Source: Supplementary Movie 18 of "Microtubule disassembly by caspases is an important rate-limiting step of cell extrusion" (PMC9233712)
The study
The authors film the notum, a single-layer epithelium on the back of the thorax, in living Drosophila pupae, and test what caspases, actomyosin and microtubules do when cells are expelled from the layer (extrusion).

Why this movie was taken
It tests a microtubule-depolymerising drug in cells with caspase activation blocked. Pupae about 16 h after pupal formation carry clones expressing RNAi against hid, a pro-apoptotic gene needed for caspase activation. Green is E-cadherin-GFP, outlining cell junctions in all cells; magenta (RFP) marks hid-RNAi clones; cells without magenta are wild type. Left: pupa injected with ethanol and water (control). Right: pupa injected with colcemid (2.5 mM). Frames are probably local z-projections. The printed clock runs from 00:00 to 08:15 h:min, which over 100 frames means about 5 min per frame. Scale bar 25 µm. Solid dots are drawn on by the authors; in a related figure dots mark extrusions, but their meaning here is not stated.

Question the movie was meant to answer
How does colcemid injection affect cell extrusion inside and outside the hid-RNAi clones, compared with control injection?

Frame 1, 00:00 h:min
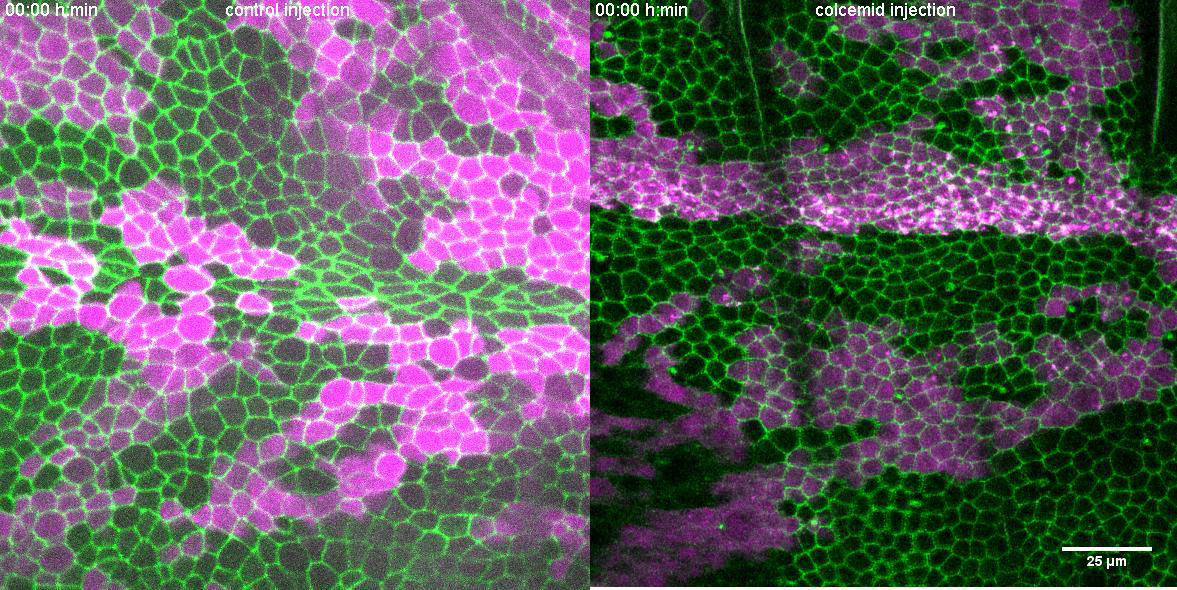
The notum is a single sheet of epithelial cells joined at their apical sides by adherens junctions, which E-cadherin-GFP outlines. The sheet loses cells without tearing: in this tissue, caspase activation normally precedes extrusion, then the cell's apex shrinks, neighbours close over it and the body leaves basally. Cells in the RFP-marked clones express hid RNAi, so most should be unable to activate caspases and should rarely extrude, while unmarked wild-type cells beside them keep the pathway. Colcemid stops tubulin from polymerising, so the experiment asks whether losing microtubules can drive extrusion when caspases are blocked.

At the start both epithelia are continuous, with closed junctional outlines in and out of the clones and no obvious gaps. In the control, a strip of wild-type cells is stretched lengthwise between clones, probably near the midline, where compaction and cell loss are known to be frequent. Several large, round cells of both genotypes are probably rounding for mitosis. In the colcemid pupa, one band of hid-RNAi cells already has small, crowded apices, so small size alone cannot be read as a drug response. Its junctions fade at one corner, probably because the tissue there lies outside the projected plane. A single frame cannot show which small cells are extruding.

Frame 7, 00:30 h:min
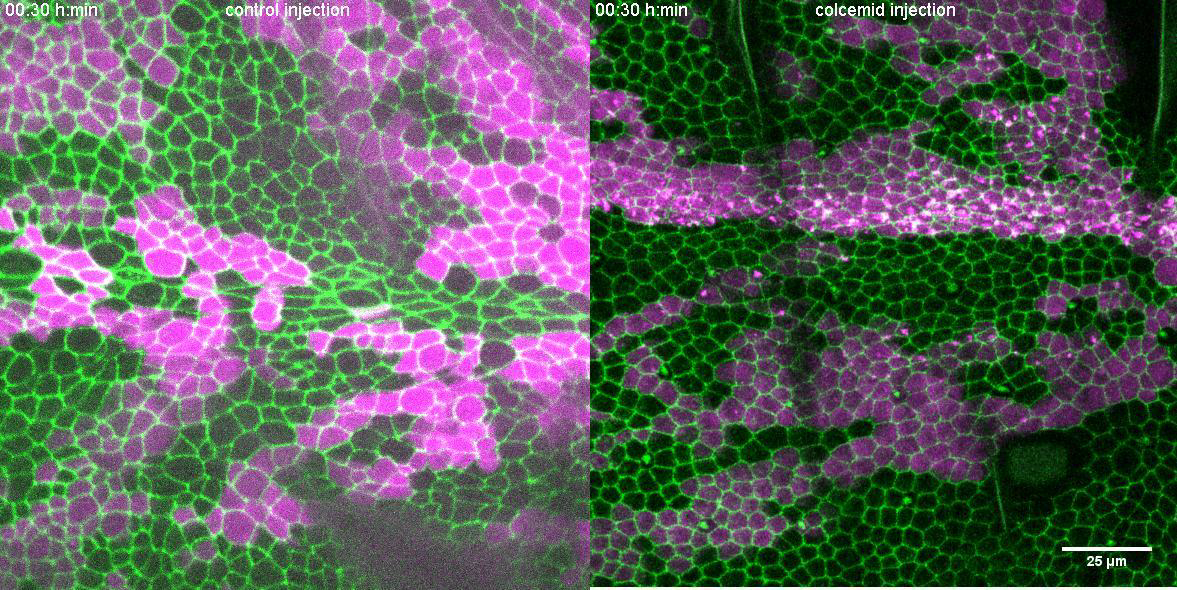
The control epithelium is dividing, which confirms that many of the large round cells were in mitosis. Beside the stretched midline strip, a wild-type cell rounds up, stays round for about 15 minutes, then gives way to smaller cells. A rounded hid-RNAi cell at a nearby clone edge elongates and splits over the last 10 minutes. Blocking hid therefore leaves division intact, as expected for a pro-apoptotic gene. These cells must be able to build a spindle, so their microtubules work, and the new small apices come from cytokinesis rather than extrusion.

The colcemid-treated sheet barely changes: I see no clear division or extrusion in either genotype, and the clone edges hold. Arrested round cells, the expected sign of spindle loss, are not obvious either, so drug action cannot yet be judged. Cells in the faded corner regain sharp, closed junctions by 00:15, supporting an out-of-plane cause. The square dark patch comes and goes between frames, so it is probably a projection fault, not a wound.

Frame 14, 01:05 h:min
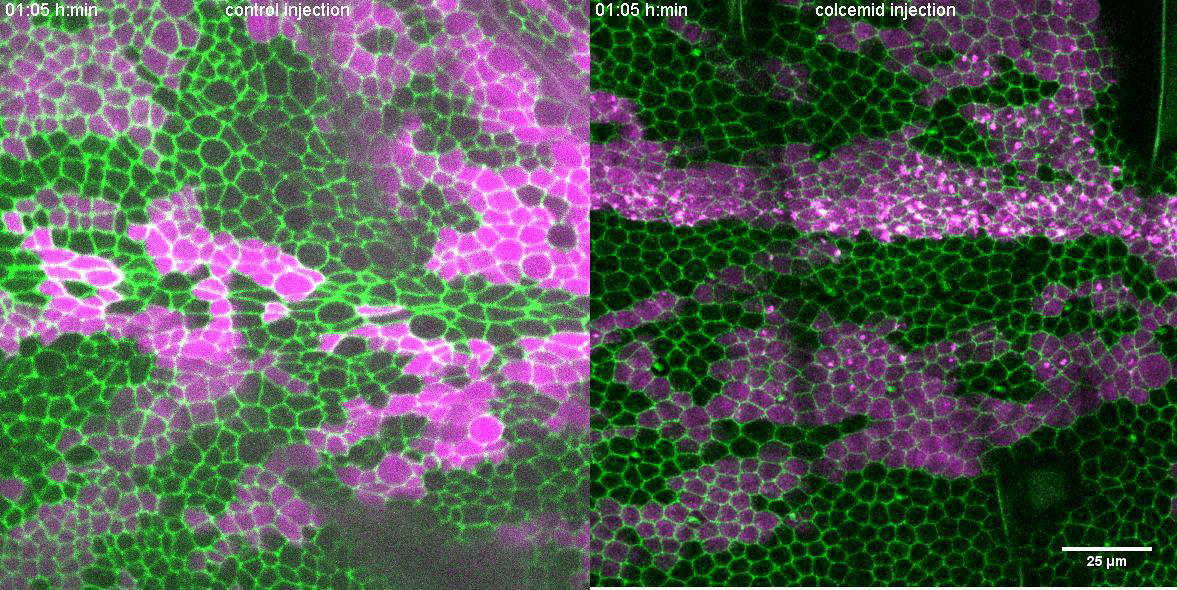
The control sheet is now losing wild-type cells while it keeps dividing. Author dots flash four times, each in one frame: three fall in the stretched wild-type strip at 00:35, 00:50 and 01:00, the fourth on a wild-type cell wedged against a hid-RNAi clone at 01:00. That cell can be followed: its apex shrinks over about 25 minutes to a small E-cadherin ring and closes by 00:55, one frame before its dot. The dots therefore probably mark finished extrusions, and all four losses here are of caspase-competent cells, as expected.

Inside the strip, a rounded hid-RNAi cell narrows and splits by 00:40, and its small island keeps shrinking apically. This could be its daughters being squeezed by neighbours or an early extrusion, but the apices are still open. A hid-RNAi cell at a clone tip, slender at 00:30, rounds from about 00:55, probably entering mitosis.

The colcemid epithelium stays continuous, without clear divisions, and has a single dot, at 00:45, among wild-type cells just below the compact hid-RNAi band. One hour of treatment has therefore not triggered widespread extrusion in either genotype.

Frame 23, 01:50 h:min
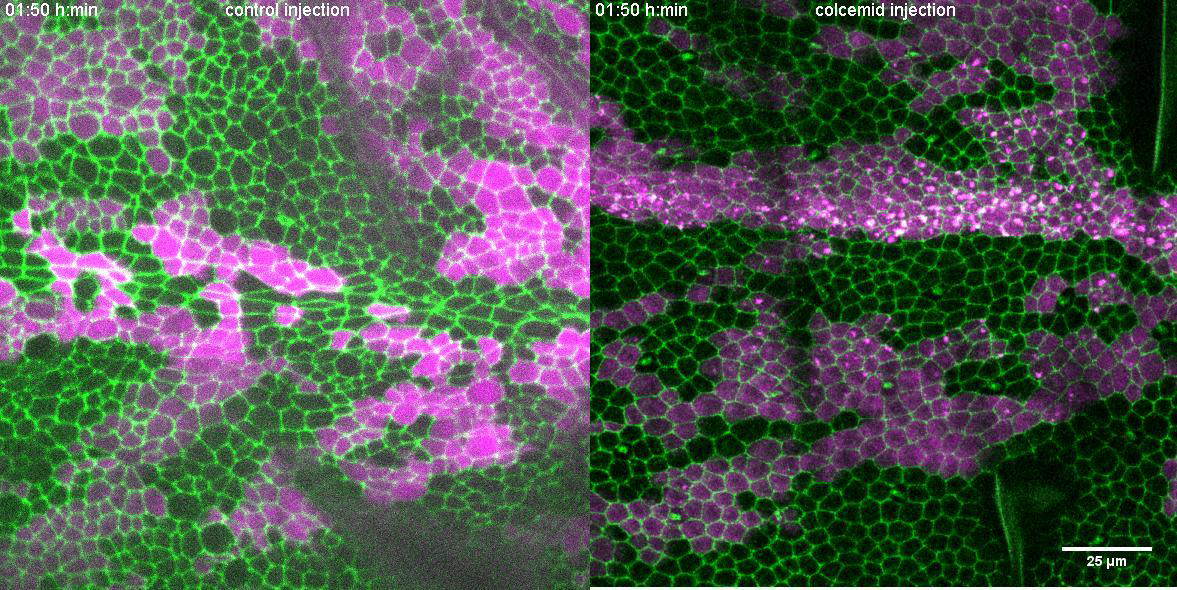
The control epithelium keeps dividing in both genotypes. The hid-RNAi cell that was rounding at the clone tip gives way to smaller cells by about 01:10, so it was indeed in mitosis. A round wild-type cell enclosed by a clone also narrows and is replaced by smaller cells by 01:30. Three more author dots, at 01:20, 01:30 and 01:45, fall in or at the edge of the stretched wild-type strip. The cell under the 01:20 dot first thins to a sliver between its neighbours, so losses still cluster among crowded caspase-competent cells.

The small hid-RNAi island inside that strip has stopped shrinking and is still open at 01:50. This weakens my earlier suggestion of an early extrusion and fits daughters that are compressed but retained.

The colcemid epithelium gets only its second dot, at 01:20, again on the wild-type side of the compact hid-RNAi band's lower border; I cannot see an apex close there. The sheet otherwise holds, with no clear division or mitotic arrest, so two marked events in nearly two hours do not yet show a drug effect.

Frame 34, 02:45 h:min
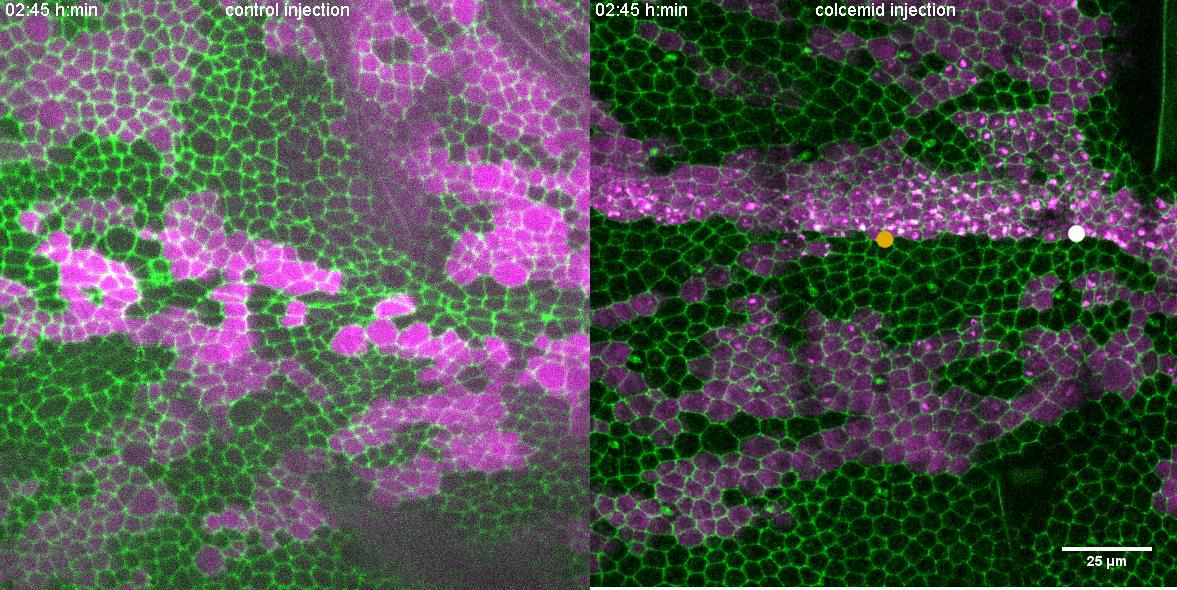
The colcemid-treated epithelium now seems to be losing cells: six author dots appear from 02:15 to 02:45, after only two before. One sits in wild-type tissue below the compact hid-RNAi band, and the others lie at or near the edges of hid-RNAi clones, mostly along the band's lower border. One of the two at 02:45 is drawn in a new colour and may separate clone cells from wild-type extrusions, but that is a guess. I cannot see these apices close or assign the border events to a genotype, so caspase-independent loss remains unproven. A dark, round wild-type cell above the band appears at about 02:05 and stays round, longer than the roughly 15 minutes of control mitoses. It may be arrested, but it abuts a compact E-cadherin knot and could instead belong to a sensory organ.

The control has four dots and keeps dividing: a hid-RNAi cell at a clone tip rounds by 02:25 and gives way to smaller cells by 02:35. In the strip, a slender hid-RNAi island narrows beside a swelling wild-type cell, then re-expands by 02:45 as that neighbour vanishes, probably by dividing. Three hid-RNAi cells just below also round together, so the island may likewise be entering mitosis.

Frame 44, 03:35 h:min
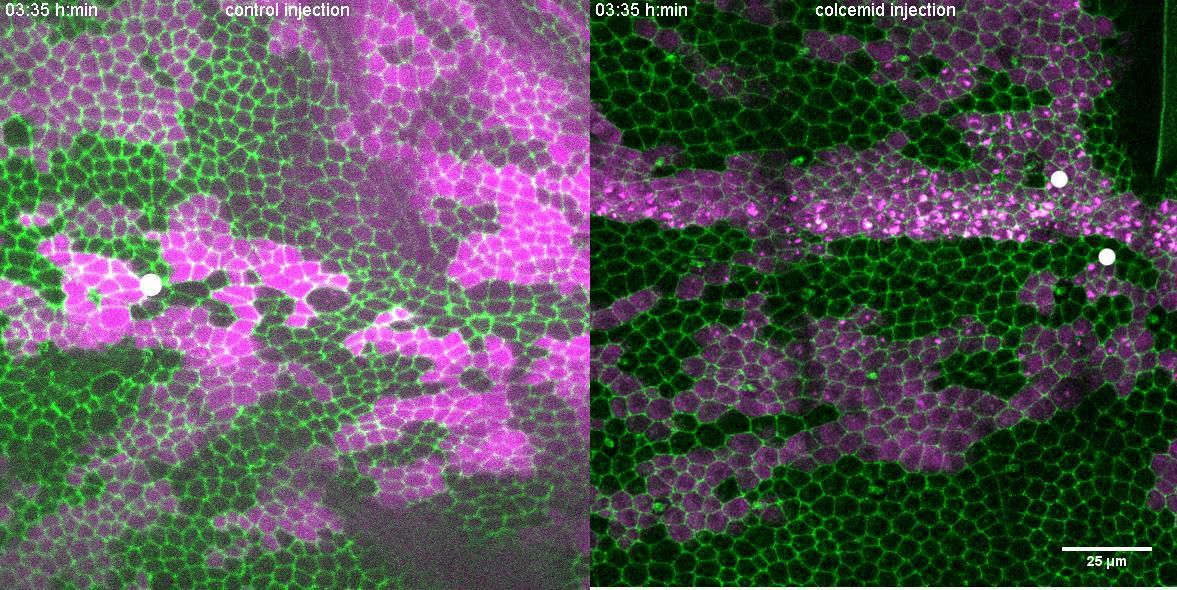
The control epithelium divides in a small burst. Three neighbouring hid-RNAi cells beside the stretched strip, and the hid-RNAi island within it, are fully rounded by 02:55, and by 03:10 smaller cells occupy their places. The island visibly splits in two, so its re-expansion at 02:45 was mitotic rounding. Hid depletion and vehicle injection therefore spare the spindle. The division wave is ebbing, however: control cell outlines have risen by more than half since the start, and large round cells are now few. A wild-type cell in the strip swells between clones from about 03:20 and may be the next to enter mitosis.

If dots mark extrusions, both tissues are losing mainly caspase-competent cells, and at a similar pace: eleven in the control, mostly in or beside the strip, and twelve after colcemid, nine of them in wild-type tissue flanking the lower border of the compact hid-RNAi band. All are white, which fits white marking wild-type losses.

The colcemid sheet stays closed, without a clear division or build-up of round cells. The dark round cell above its band has flattened among its neighbours by 03:25 without splitting. The equal dot count argues against a strong extra effect so far, and extrusion from inside clones remains undemonstrated.

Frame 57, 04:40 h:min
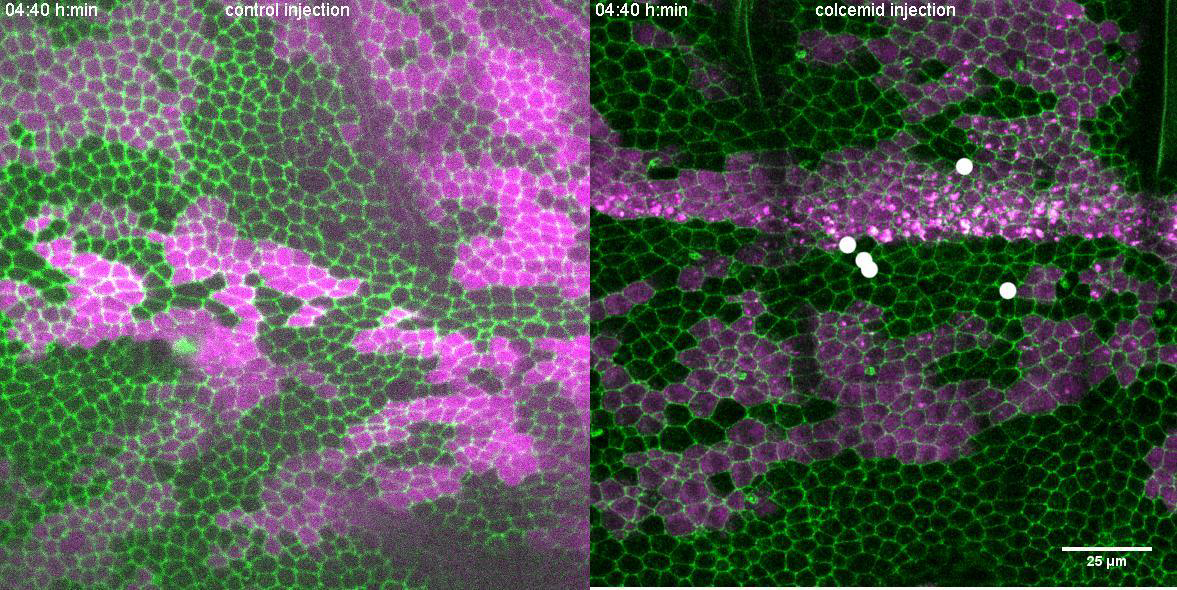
Extrusion now accelerates after colcemid while the control holds its earlier pace, and losses are still mainly wild-type. I count 23 new dots after colcemid against 15 in the control. Second-colour dots lie on hid-RNAi clones: two in the control (04:10 at a clone tip, 04:25 in a lower clone) and four after colcemid, all in or at the edge of the compact band (03:40, 03:55 and two at 04:15). This supports that colour marking clone losses, and such escape evidently does not require the drug.

At 04:40 the colcemid tissue gains five white dots, three side by side along the band's lower border. In other notum work, extrusion triggers ERK pulses that shut down caspases in neighbours for about an hour [PMC13687027], so such clustering is notable, but one burst proves no drug effect.

In the control, the swollen wild-type cell gives way to smaller cells by 03:45, consistent with division. A wild-type cell with a thick E-cadherin outline in the strip rounds by 04:05, then collapses to a bright rosette at 04:20–04:30. Small apices reappear there by 04:40, and no dot marks it, so it more likely divided than left; sensory organ precursors also leave very small daughters [PMC10323232]. Both sheets remain sealed.

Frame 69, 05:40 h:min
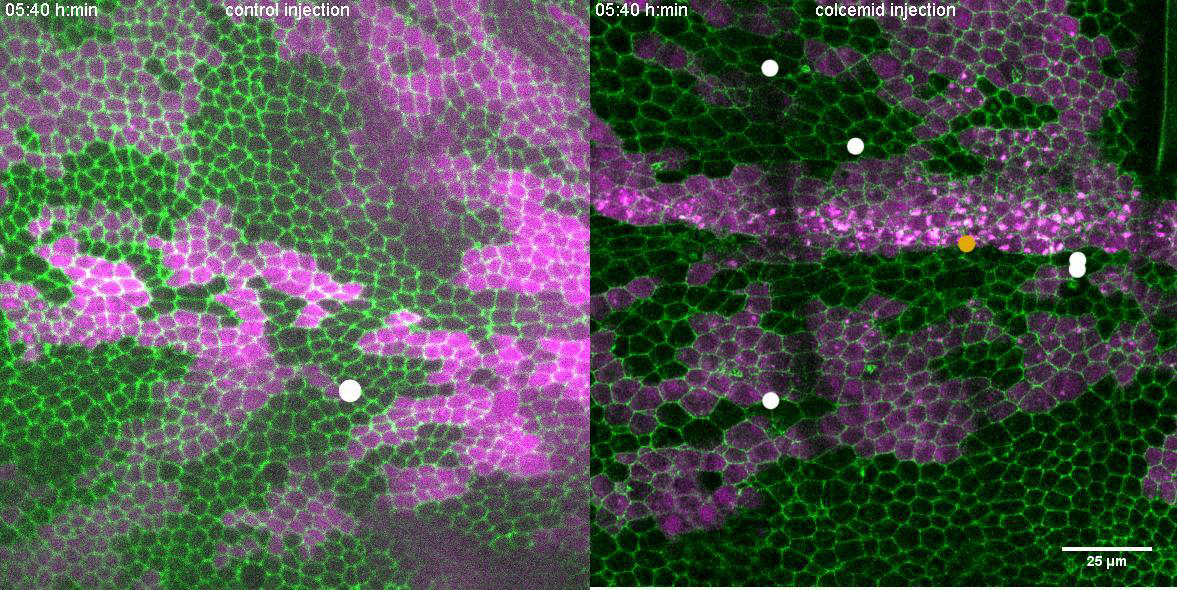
Colcemid-treated tissue now loses cells about three times faster than the control, and the difference reaches the hid-RNAi cells. If dots mark extrusions, I count 34 white dots after colcemid against eleven in the control, whose losses again fall mostly in or beside the stretched strip. The colcemid losses have spread beyond the compact band's lower border into wild-type tissue above it and far below it. Six second-colour dots follow colcemid (two at 04:45, two at 05:20, one each at 05:25 and 05:40); the control shows none. This strengthens the hint that microtubule loss lets caspase-blocked cells leave.

Five of the six come from the crowded band, so compression may be contributing, and incomplete hid knockdown could also allow escape. The sixth, at 04:45, lies at the corner of a lower clone, where a small, weakly RFP-positive apex closes in the frames before the dot. The two tissues differ in crowding, so raw counts are not a fair comparison.

Both sheets stay sealed as they lose cells. In the control strip, the two small E-cadherin-rich apices left at the earlier rosette close one after the other, by about 05:10 and 05:20, and a dot follows each one frame later. Junctions stay bright there, as expected where neighbours meet over a lost apex.

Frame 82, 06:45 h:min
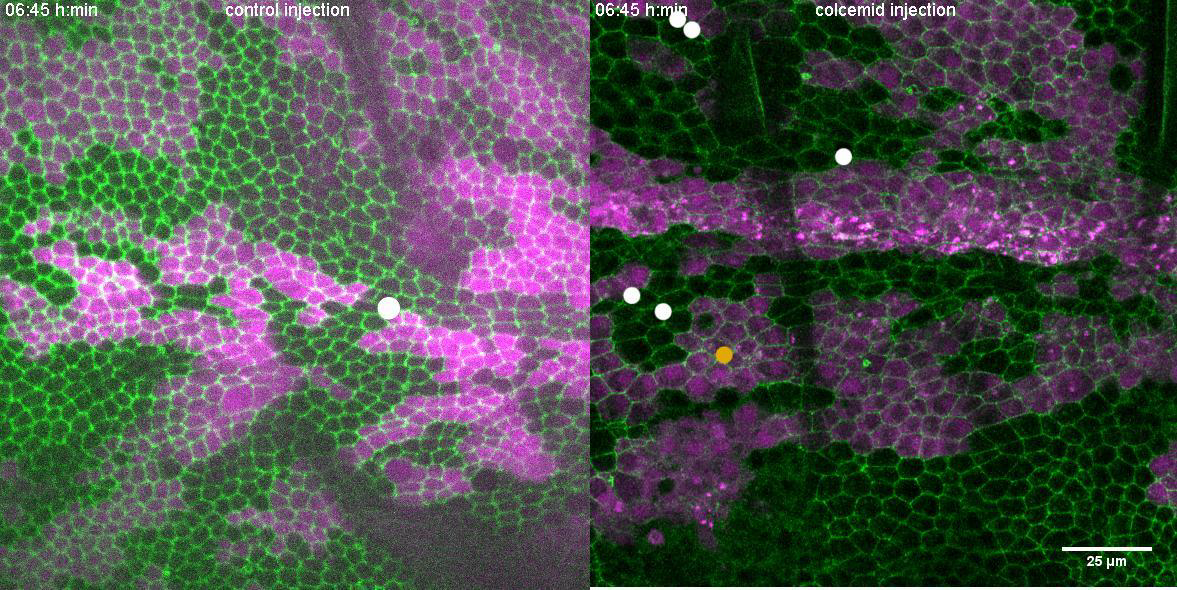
Colcemid-treated tissue is now losing caspase-blocked cells repeatedly, which strengthens the earlier hint that microtubule loss permits extrusion without hid. If dots mark extrusions, I count 15 second-colour dots after colcemid and none in the control, alongside 56 and nine white dots. Eleven second-colour dots lie in the compact band, seven of them in the band between 06:25 and 06:35, but four (two at 05:55, then 06:10 and 06:45) fall in hid-RNAi clones below it whose cells have larger apices. Initial crowding alone is therefore less likely to explain the losses, although incomplete knockdown remains possible. An E-cadherin knot beside the 06:10 dot was already present at 05:40, so it does not show closure.

Remaining treated cells are broader: clone apices have grown by roughly a quarter since the start, probably as survivors fill the space of lost neighbours, though a shift in projection depth could contribute. The sheet stays sealed where junctions are resolved; they blur at one lower corner.

In the control, losses stay with wild-type tissue, including four dots within ten minutes in a small pocket bordering clones. One dot (06:05) falls at the upper end of the bright convergence in its strip, which loosens by 06:25, consistent with junctions rearranging after closure.

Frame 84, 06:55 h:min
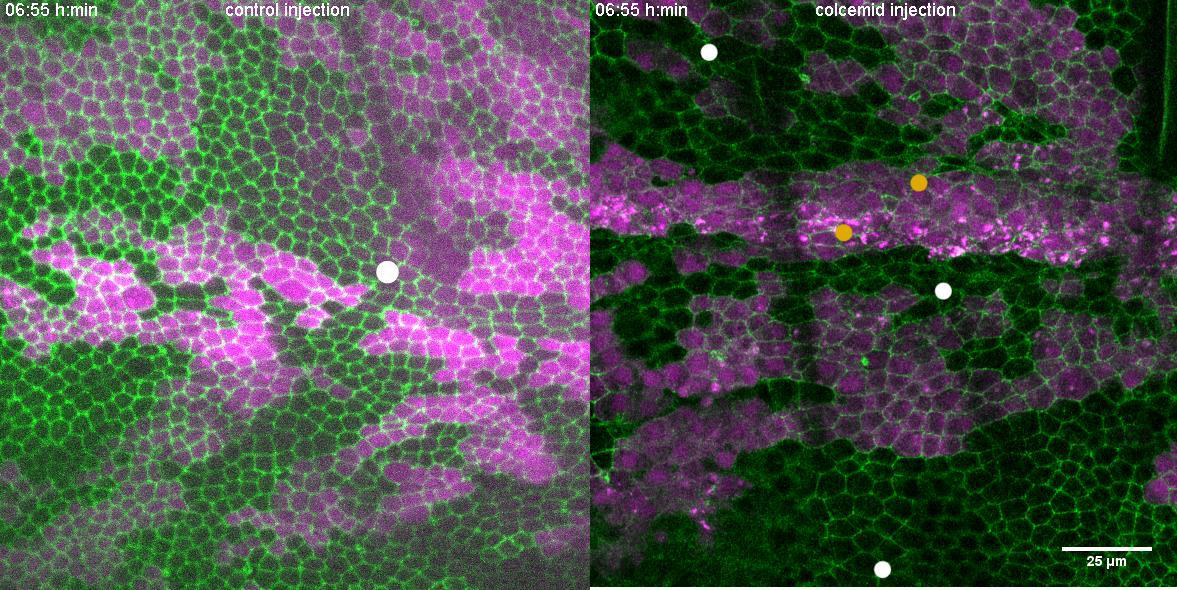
Caspase-blocked cells are still leaving quickly after colcemid, at the pace already reached around 06:30. If dots mark extrusions, six fall in hid-RNAi cells within ten minutes, against four in wild-type cells. Five lie in or at the edge of the compact band, two of them side by side at 06:50. The sixth falls in the clone above the band, where apices are larger and a small apex narrows to a knot before the dot, so losses now reach clones on both sides of the band. This further weakens initial crowding as the sole cause. In other work, ERK pulses protect neighbours by shutting down caspases [PMC13687027]; cells leaving without caspases might escape that brake, allowing neighbours to go together, but that is a guess. One wild-type loss again lies far below the clones among broad cells. I see no persistent gaps where junctions are resolved.

The control adds one wild-type dot, about 10 µm from the one at 06:45, and none in clones. A round wild-type cell beside a lower clone is no longer distinct by 06:55, perhaps having divided. Junctions in the blurred patch nearby reappear, so that loss of signal was not damage.

